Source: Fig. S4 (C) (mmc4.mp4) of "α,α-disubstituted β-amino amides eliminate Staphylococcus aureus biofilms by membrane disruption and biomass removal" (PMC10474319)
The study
The authors test how small cationic antimicrobial peptidomimetics (α,α-disubstituted β-amino amides) and control compounds act on Staphylococcus aureus biofilms, looking at membrane integrity and at whether the biofilm stays on the surface.

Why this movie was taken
It is the chlorhexidine (CHX, a cationic disinfectant) control. Biofilm of S. aureus strain AH2547 was grown on glass coupons in a CDC biofilm reactor for 48 h, stained, placed in a treatment flow cell and filmed by confocal microscopy. It received full-strength TSB medium for 3 min, then 100 µM CHX for 3 h. Green: GFP made by the bacteria (large protein, 27 kDa). Red: calcein red-orange stain (small dye, about 790 Da). Loss of either signal is used to judge leakage from cells. Bright field: biofilm appears dark and bare areas white, independent of fluorescence. The opening card reads "CHX 100 µM, 180 min, GFP-RFP-Bf channels"; the last frame is a credit card. Z-step 10 µm. Panel arrangement, frame interval and scale for the movie are not stated.

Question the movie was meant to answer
Do green fluorescence, red fluorescence and the bright-field biofilm change during CHX exposure, and if so how and when?

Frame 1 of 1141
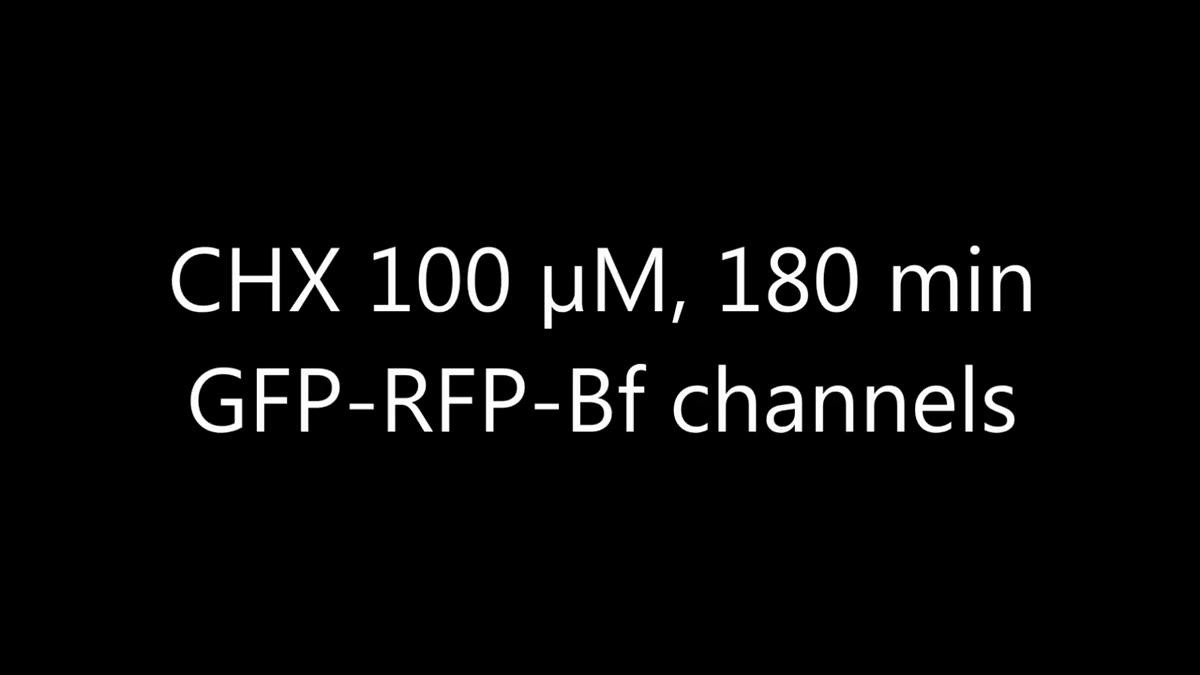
The system is a 48 h *Staphylococcus aureus* biofilm, a community of cocci attached to glass and, as known from other work, held together by a matrix of polysaccharide, protein and extracellular DNA. Each cell keeps its contents behind a cytoplasmic membrane rich in anionic lipids, inside a thick peptidoglycan wall carrying teichoic acids. Chlorhexidine, a cationic bisbiguanide, is drawn to these negative charges and can disrupt the membrane, but it must first penetrate the matrix and may be held up by binding there.

Two cytosolic reporters of very different size test the barrier. Calcein (about 790 Da) should escape through modest lesions, whereas GFP (27 kDa) needs larger breaches in membrane and wall. Losing calcein alone would suggest limited permeabilization; losing both would suggest gross damage or loss of whole cells, which bright field can separate by showing whether biomass stays on the glass. Fading could also come from bleaching or, for GFP, acidification or denaturation, and chlorhexidine can coagulate cytoplasm and so might trap protein inside.

No cells are visible yet: this opening card only names the treatment, 100 µM for 180 min, and the channels. The biofilm's starting state, in medium before chlorhexidine, remains to be seen.

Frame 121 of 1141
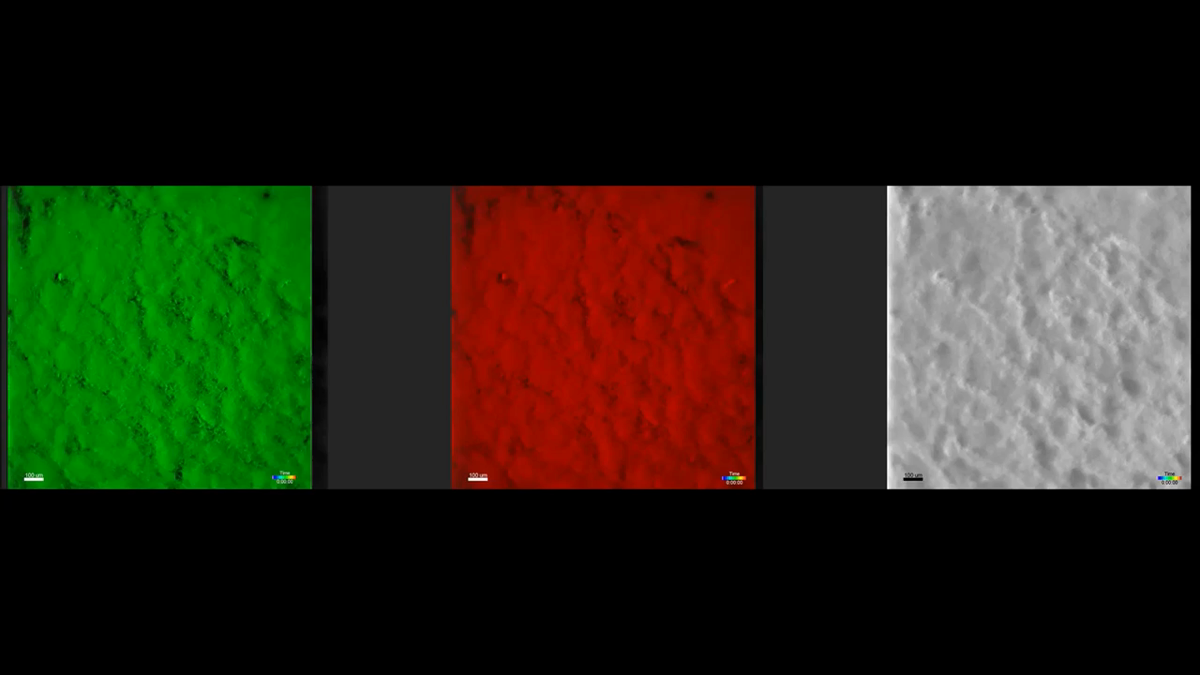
The biofilm begins as a confluent, largely intact community: its cells retain both GFP and calcein across nearly the whole field, and the clock still reads 0:00:00, so this is the baseline, most likely in medium before chlorhexidine arrives. Calcein retention means that most membranes still hold even a small dye. If it was loaded in its usual AM form, the cells also had working esterases when stained.

Bright field shows a continuous, lumpy layer with no clear stretch of bare glass. The bacteria have built mounds tens of micrometres to roughly 100 µm across, each containing very many cocci, too small to resolve at this scale. The same crevices and a few pits are dim in both reporters and have matching relief in bright field, so they probably mark thinner or lower biofilm rather than leaky cells. Later loss should therefore be judged against this uneven starting signal.

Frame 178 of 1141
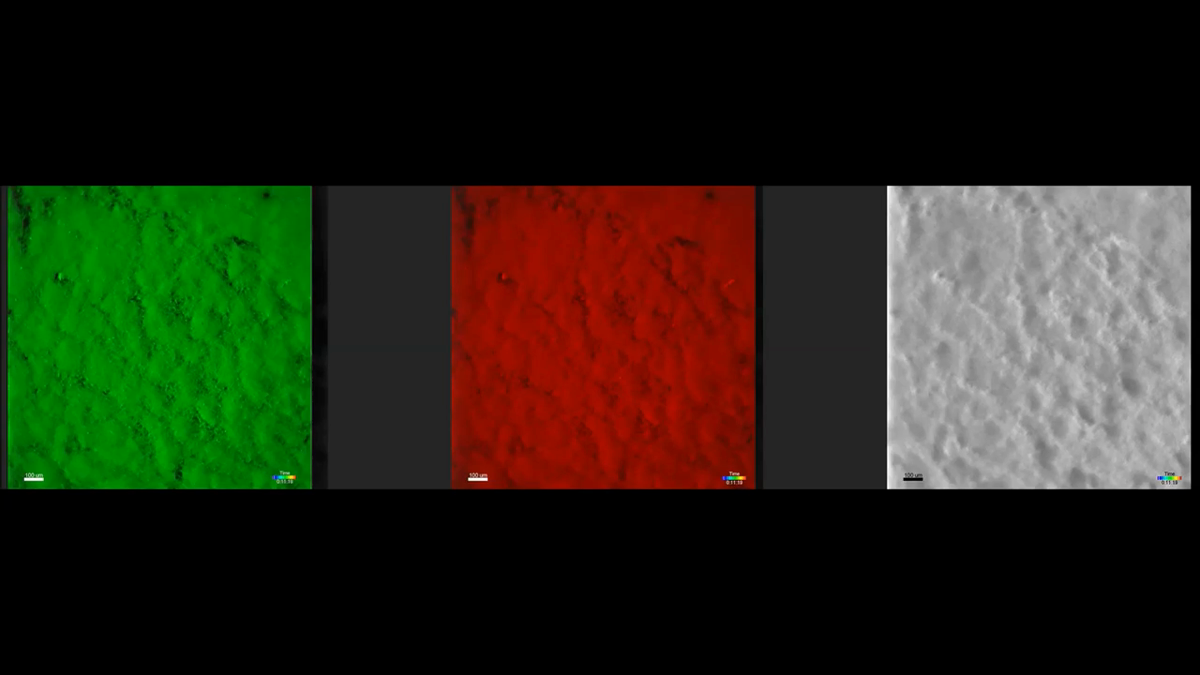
The biofilm is holding both its structure and its cell contents: by about 11 min on the clock, GFP and calcein still fill the same mounds, and any dimming of calcein is too slight to call leakage. If the clock began with the 3 min of medium, chlorhexidine has been flowing for roughly 8 min, although dead volume in the tubing could make the real exposure shorter.

Retained calcein is the more telling sign, because it should escape through smaller lesions than GFP. Most cells therefore have not lost their barrier to a dye of about 790 Da, though leakage of ions or a collapse of membrane potential would go unseen here. The drug is probably still penetrating, with much of it bound by the anionic matrix and outermost cells, or the early membrane damage is limited.

In bright field the mounds and crevices keep their places and no bare glass opens, so adhesion and cohesion also persist.

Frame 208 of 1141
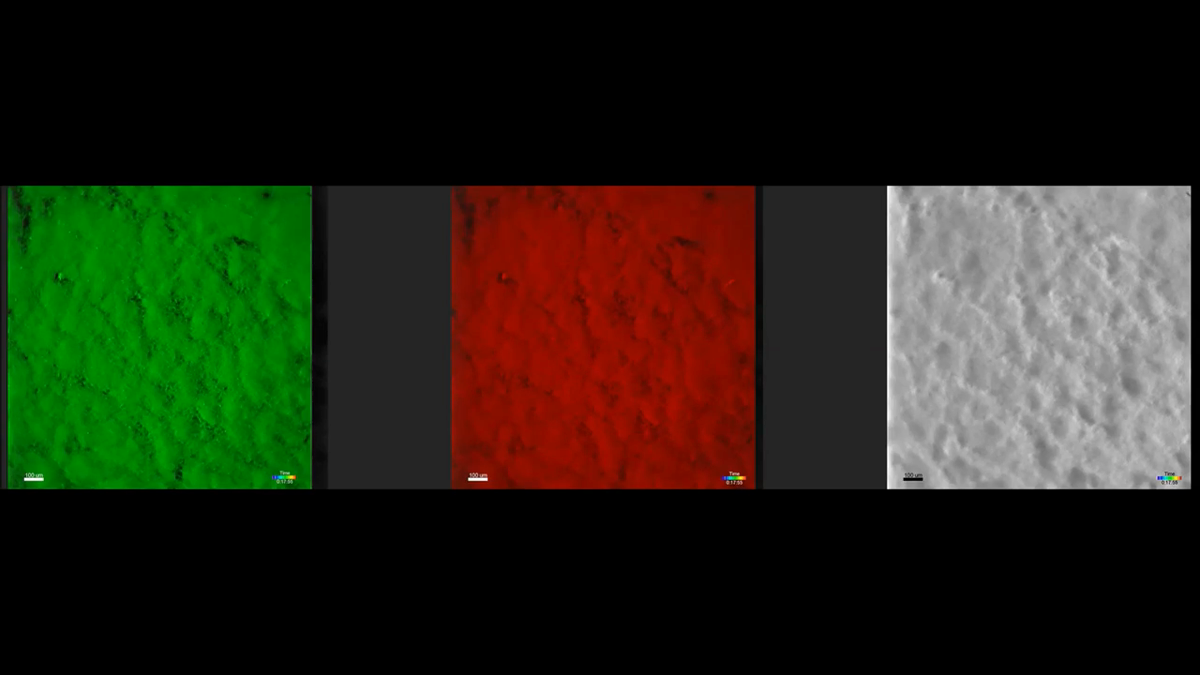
The biofilm shows no clear change between about 11 and 18 min on the clock: its cells still hold both calcein and GFP, and the same mounds and crevices stay attached in bright field. Any softening of the calcein signal is too small to count as leakage, and no dark front spreads from the crevices, where chlorhexidine might reach cells first.

The delay is informative. In other work, free-floating *S. aureus* is inhibited by chlorhexidine well below 100 µM, so drug held up in the matrix could explain the lag. But the cells may already be injured: loss of ions, membrane potential or viability need not release either reporter. GFP's steadiness gives no sign of strong cytoplasmic acidification, which dims many GFP variants. Because both reporters have kept their signal through repeated imaging, bleaching has so far been slow, so a later abrupt loss would be hard to blame on light alone.

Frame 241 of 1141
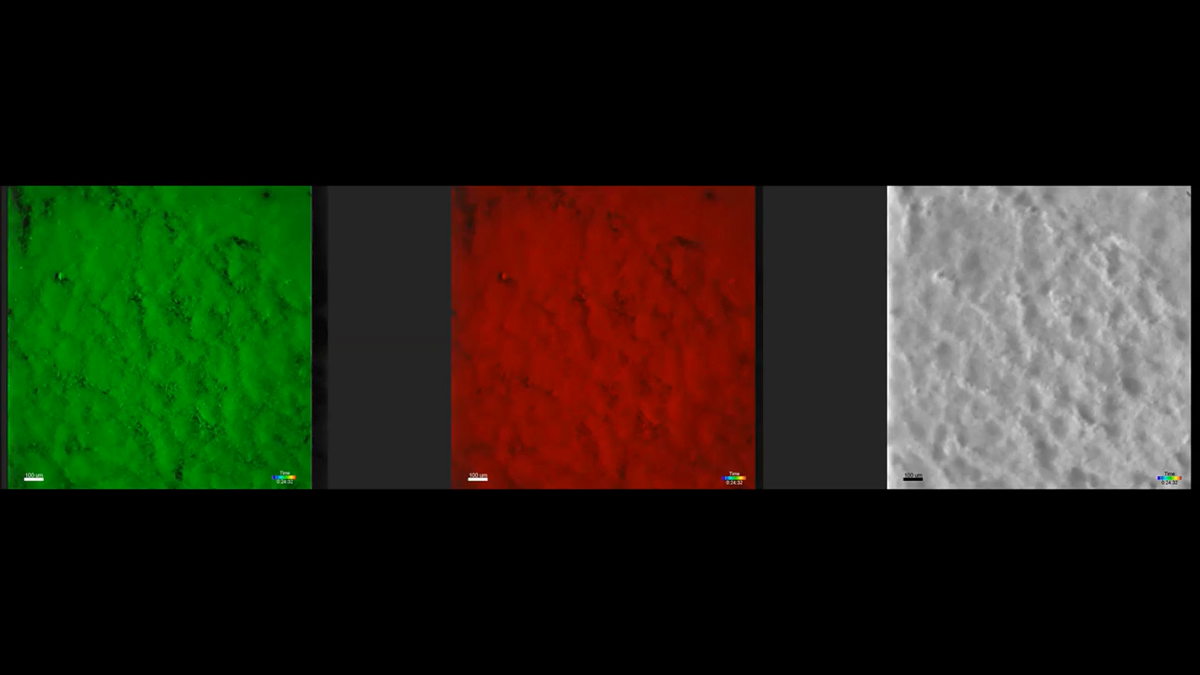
The biofilm stays attached at about 24 min on the clock, but its cells are now giving slightly less of both reporters. Over these 7 min calcein falls by about 5 to 6% and GFP by about 3%, evenly across the field. An untreated biofilm filmed the same way loses about 3% and under 1% over this stretch, so bleaching or ordinary dye efflux accounts for part of the calcein loss, and something related to the treatment probably adds a little to both.

Dye falling faster than protein is the order expected of small membrane lesions, but it is also the order in the untreated biofilm, so it does not prove leakage. From about 20 min bright field also begins to change: the mounds darken slightly against their borders, a shift the untreated biofilm lacks. Cells or matrix becoming denser and scattering more light as chlorhexidine binds could dim both reporters together; that is a guess.

No dark front advances from crevices or pits, no mound empties suddenly, and no bare glass opens, so detachment does not explain the dimming.

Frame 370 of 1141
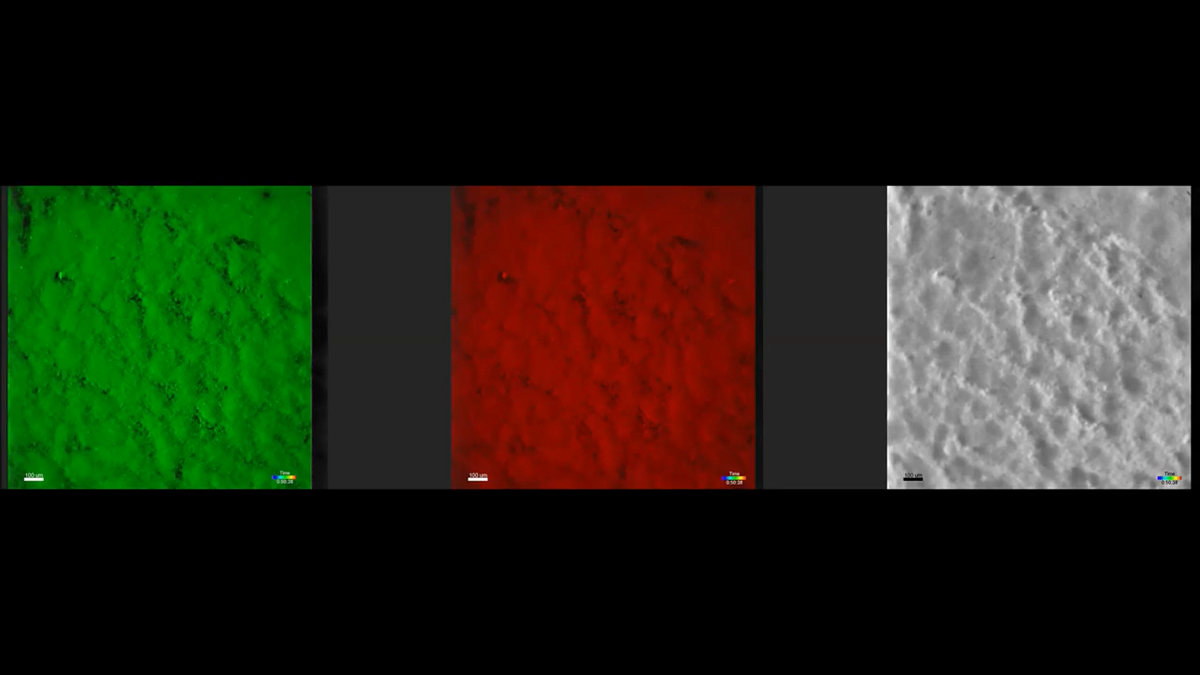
The biofilm remains attached and most of its cells still hold both reporters at about 50 min on the clock, so chlorhexidine has caused no wholesale leakage. Calcein is at most slightly dimmer than at 24 min, and GFP stays nearly level. The slow calcein loss suspected earlier has not accelerated, which weakens the case for progressive membrane opening and leaves slow bleaching or minor dye efflux as good explanations.

The clearer change is in bright field, where the borders between mounds gradually sharpen while every mound and ridge keeps its place. The community may be compacting slightly, as a cationic drug neutralizes and cross-links its anionic matrix, or the cells may be becoming denser as chlorhexidine coagulates cytoplasm, which would also help trap GFP. Both are guesses, and a small focus drift could sharpen relief too. No bare glass opens, so cohesion and adhesion persist, but reporter retention does not show that the cells are alive.

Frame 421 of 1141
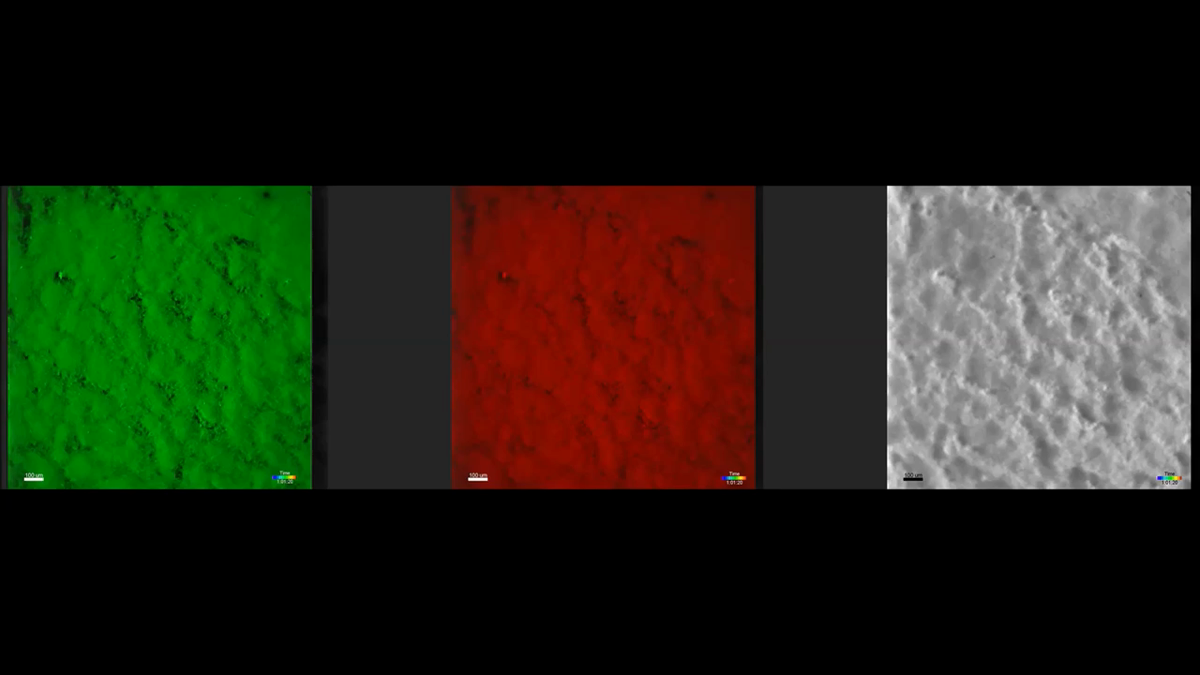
The biofilm does not visibly change between about 50 and 61 min on the clock: its cells keep both calcein and GFP, and the same mounds stay attached with no bare glass opening. The sharpening of mound borders in bright field has nearly levelled off, so any compaction or cell densification was probably mostly complete by 50 min.

After roughly an hour of exposure, slow penetration alone is a weaker explanation for retention. A molecule as small as chlorhexidine should diffuse through a layer of this scale in minutes, and only strong binding to matrix and cell walls would stretch that to an hour. More likely, many cells have now met the drug without forming lesions that release even the small dye, or their coagulated contents are trapped. The movie cannot separate these, nor show whether the cells are alive. The steady calcein signal also argues against substantial bleaching over this interval.

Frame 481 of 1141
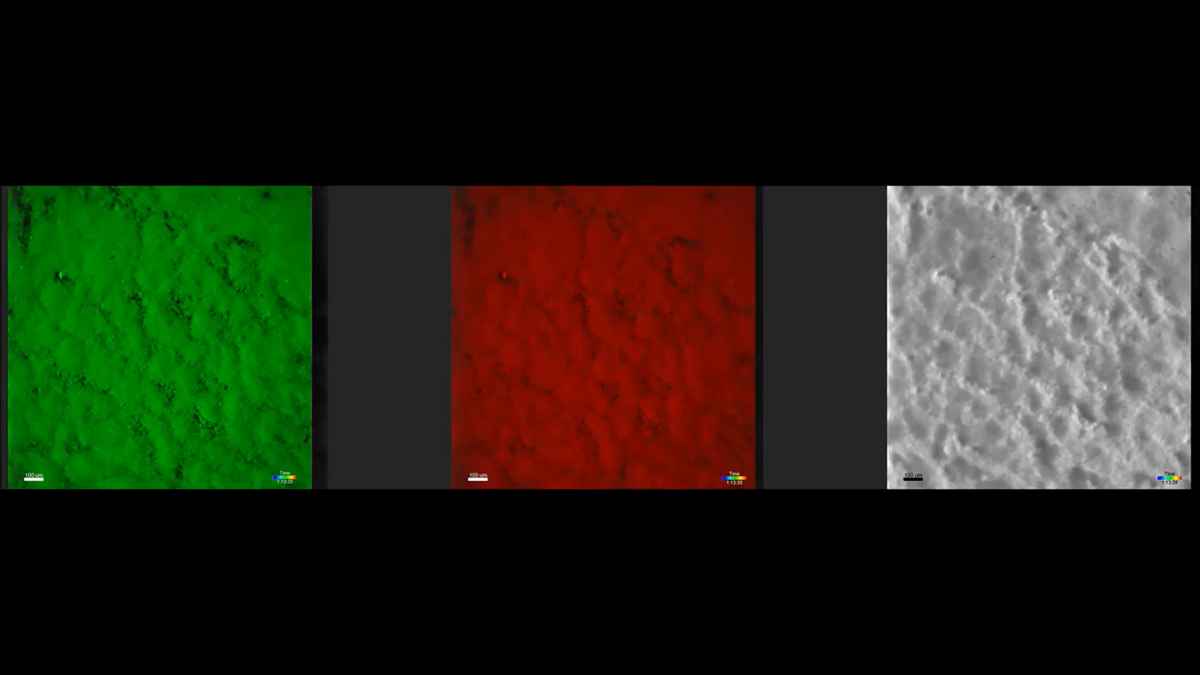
The biofilm does not visibly change between about 61 and 73 min on the clock. Its cells keep both calcein and GFP, with differences no larger than the flicker between neighbouring frames, and the same mounds and crevices stay attached in bright field with no bare glass opening. The plateau extends the earlier reading: chlorhexidine is not progressively opening membranes to even the small dye, nor is it dissolving the matrix that holds the mounds to the glass.

The community also shows no sign of growth, since mounds do not widen into the crevices and GFP does not brighten. That would fit cells that are arrested or killed with their contents still inside, but it is weak evidence: cells in a 48 h biofilm are often slow-growing anyway, and the movie does not say whether nutrients continue alongside the drug.

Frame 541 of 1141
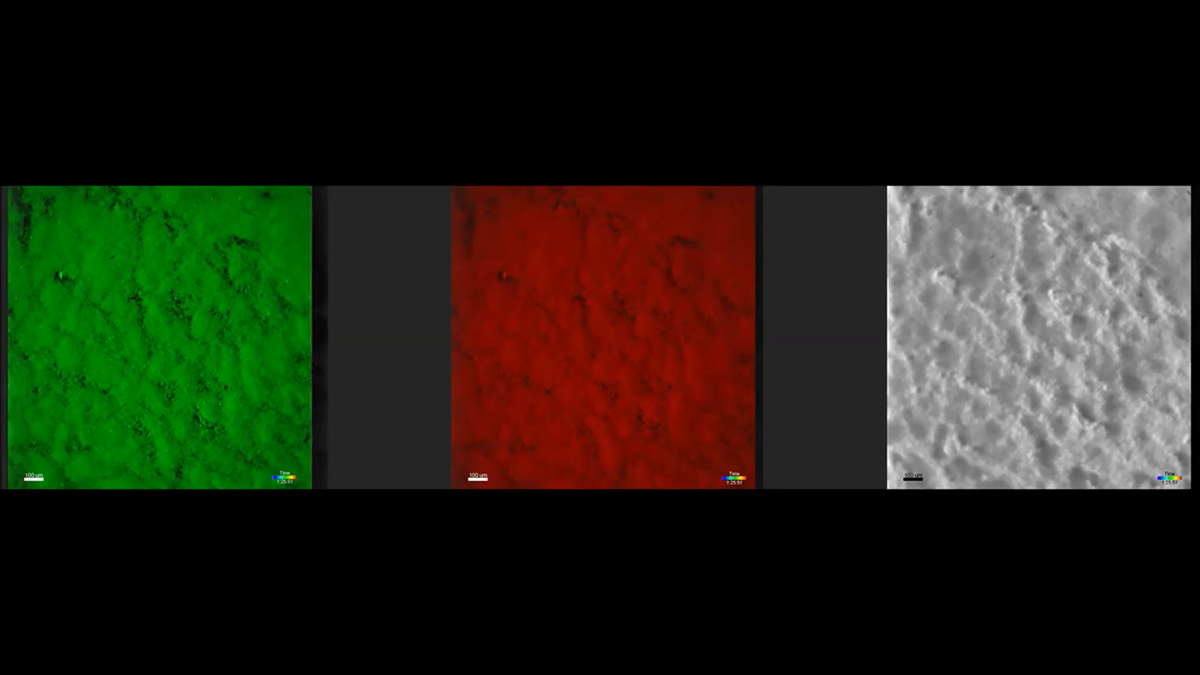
The biofilm keeps its structure between about 73 and 86 min on the clock, while its cells begin to lose a little GFP signal, first around the crevices. GFP falls by about 2 to 3% overall, roughly 4% in the crevices and 2% on mound tops, so the dim gaps deepen slightly. An untreated biofilm filmed the same way loses about 1% over this stretch. Calcein falls by about 2%, as it does without chlorhexidine, so the new change is in GFP alone.

Medium probably reaches crevice cells more freely than mound interiors, so they should be among the first to meet chlorhexidine and to feel the flow. An early GFP change there suits a drug effect spreading from exposed cells. Simple leakage is a weaker explanation, because the small dye should leave before the protein; quenching of GFP by acidification or denaturation inside injured cells is a possible alternative.

Bright GFP clumps along the crevice edges stay in place, so the drug is not washing them away, and bright field shows the same attached mounds with no bare glass.

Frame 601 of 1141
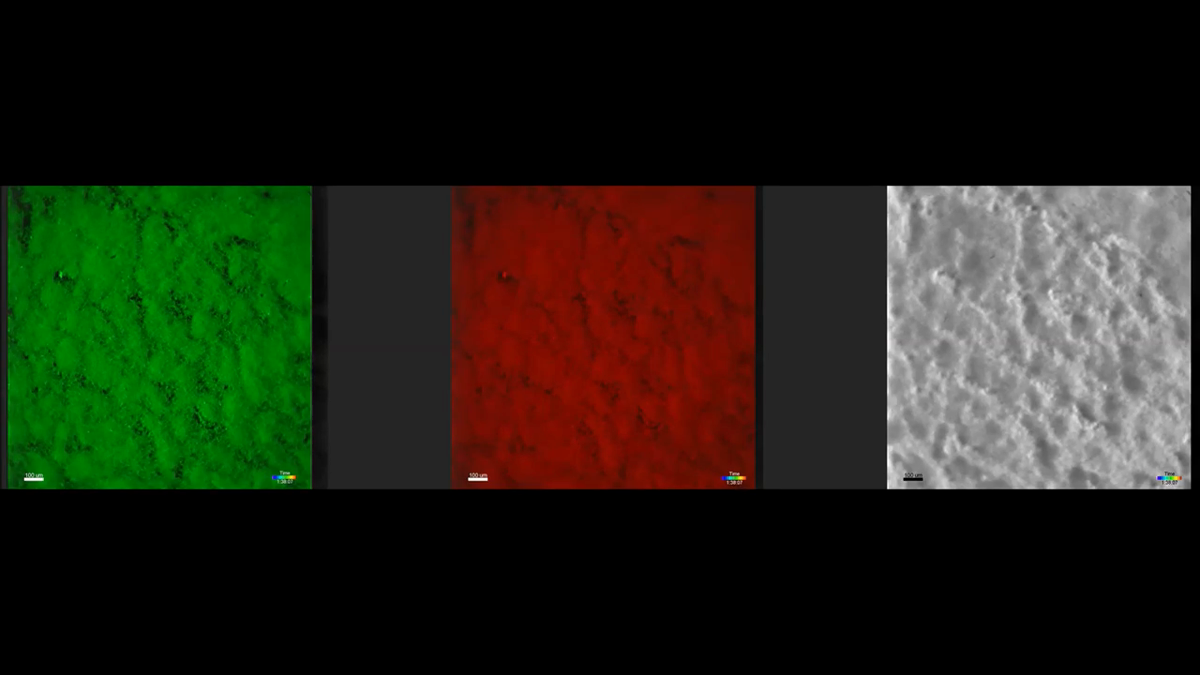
The biofilm's cells lose more GFP between about 86 and 98 min on the clock, and the loss is again strongest at the crevices. GFP falls by about 4%, more in the crevices (about 5%) than on mound tops, and fine dark specks spread along the crevice edges. An untreated biofilm loses only about 1% of its GFP over this stretch and gains no specks, so bleaching alone is an unlikely cause.

Calcein falls by a similar amount, about 4%, slightly faster than in the untreated biofilm, but smoothly and without specks. Its dim crevices neither fill in nor spread, so dye is not pouring out of many cells at once.

One caution applies to the dye as a leakage reporter. Calcein dyes are generally anionic and chlorhexidine is cationic, so the two might pair, holding dye in injured cells or in the matrix beside them. That is a guess; it could let GFP fade first where cells are damaged. Bright field shows the same attached mounds with no bare glass, so loss of biomass is not responsible.

